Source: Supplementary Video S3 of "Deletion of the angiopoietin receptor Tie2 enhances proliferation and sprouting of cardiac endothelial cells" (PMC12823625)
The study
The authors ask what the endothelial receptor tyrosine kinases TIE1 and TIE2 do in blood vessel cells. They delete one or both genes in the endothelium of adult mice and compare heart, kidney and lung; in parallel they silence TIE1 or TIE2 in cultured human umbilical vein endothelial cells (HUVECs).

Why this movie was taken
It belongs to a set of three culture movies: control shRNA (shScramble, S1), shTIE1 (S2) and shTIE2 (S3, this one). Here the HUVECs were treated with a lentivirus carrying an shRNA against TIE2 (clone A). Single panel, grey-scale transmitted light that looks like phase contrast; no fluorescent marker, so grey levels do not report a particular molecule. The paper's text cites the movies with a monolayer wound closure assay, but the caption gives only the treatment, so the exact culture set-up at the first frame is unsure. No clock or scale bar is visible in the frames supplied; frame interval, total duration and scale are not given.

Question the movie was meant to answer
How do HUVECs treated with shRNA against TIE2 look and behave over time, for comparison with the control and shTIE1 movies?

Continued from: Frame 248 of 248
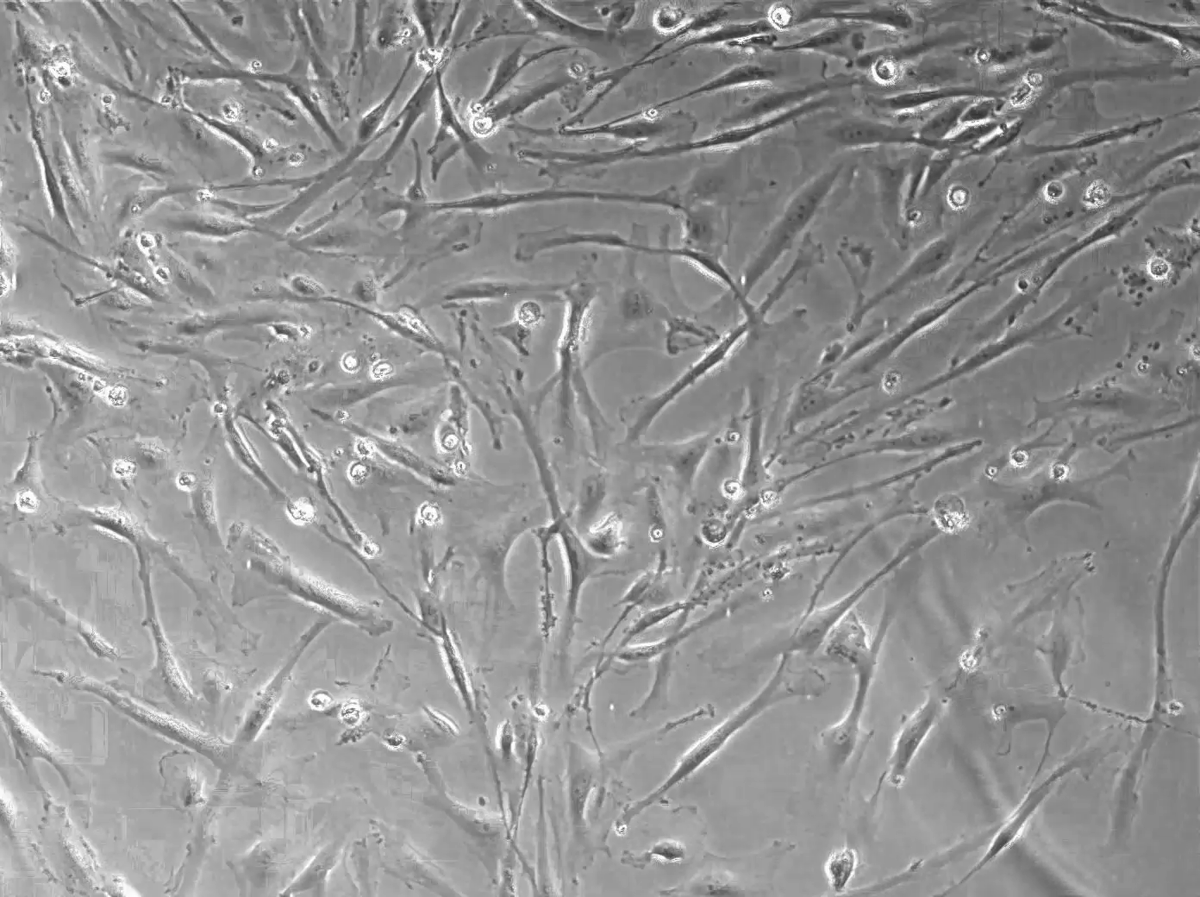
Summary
Endothelial cells spread by gripping matrix through integrins while actin pushes the membrane outward; crawling then requires a protruding front, myosin pull and rear release. Those molecules are inferred, not visible here. At frame 1 most cells are rounded; by frames 3–5 many have spread as ruffled discs, and some begin to lose symmetry. By frame 36 most are polarised, and by frame 68 many are very long, bipolar or branched. From frames 73 to 145, competing arms resolve, trailing threads thin and snap, and one cell reverses. Crowded cells form parallel streams that loosen and realign. Divisions are convincing at frames 71–76, 83–86, 105–110 and 226–236, and one is probable at 240–241. Some cells become granular and probably die, but at least two that collapsed into granular or blebbed lumps spread again. The cell-free share falls from about 15% at frame 36 to 5% at frame 95, then stays near 6–8%; no cobblestone sheet forms. Real durations are unknown: the 248 frames hold about 150 distinct pictures, and the last three steps are probably longer.

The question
The movie answers partly. Cells treated with TIE2 shRNA attach, spread, polarise, crawl and divide, but remain a loose mesh of long cells. The control differs. It starts sparser, yet its cell-free share falls from about 26% at frame 36 to 1–2% by frame 240, and most of its cells look shorter and more polygonal. Its cells also shift about 11–15 pixels per picture against about 3 here, although rounded cells are nearly the same size in both (26 and 25 pixels). If both movies share one imaging interval, TIE2-shRNA cells therefore move less as well as filling space poorly. The shTIE1 movie is far more crowded at the start and keeps many round bodies and gaps, so density prevents a fair ranking. These are single fields with different seeding and contrast, knockdown is not visible, and no movie shows a wound closing. A TIE2 effect is plausible, not proven.

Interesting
First, small round refractile bodies rise from roughly 20–27 (frames 60–73) to 52–73 (frames 205–248) in an approximate automated count. The control also rises, from about 8–15 to 17–31, so the trend is not specific to TIE2, though numbers are higher here. Death from weaker TIE2–AKT signalling, or accumulating debris, could explain it. Caspase-3/7 and membrane-integrity dyes in all three conditions, with an shRNA-resistant TIE2 rescue, would test it.

Second, the elongated cells look almost fibroblast-like beside the control, and the crowded region argues against low density alone. In other endothelial cells, TIE2 silencing caused elongation, stress fibres and less junctional VE-cadherin, through autocrine ANG2 acting on β1-integrin (PMC4316742). I am fairly sure of the shape and unsure of the cause. Stain VE-cadherin, actin and active β1-integrin at matched densities, with and without ANG2 co-silencing.

Third, rears release late, leaving beaded threads and substrate fragments (frames 68–145). The long β1-integrin adhesions reported after TIE2 silencing (PMC4316742) could slow release and crawling, but this is a guess. Image fluorescent paxillin and measure rear-adhesion lifetime against control, with and without β1-integrin or myosin inhibition.

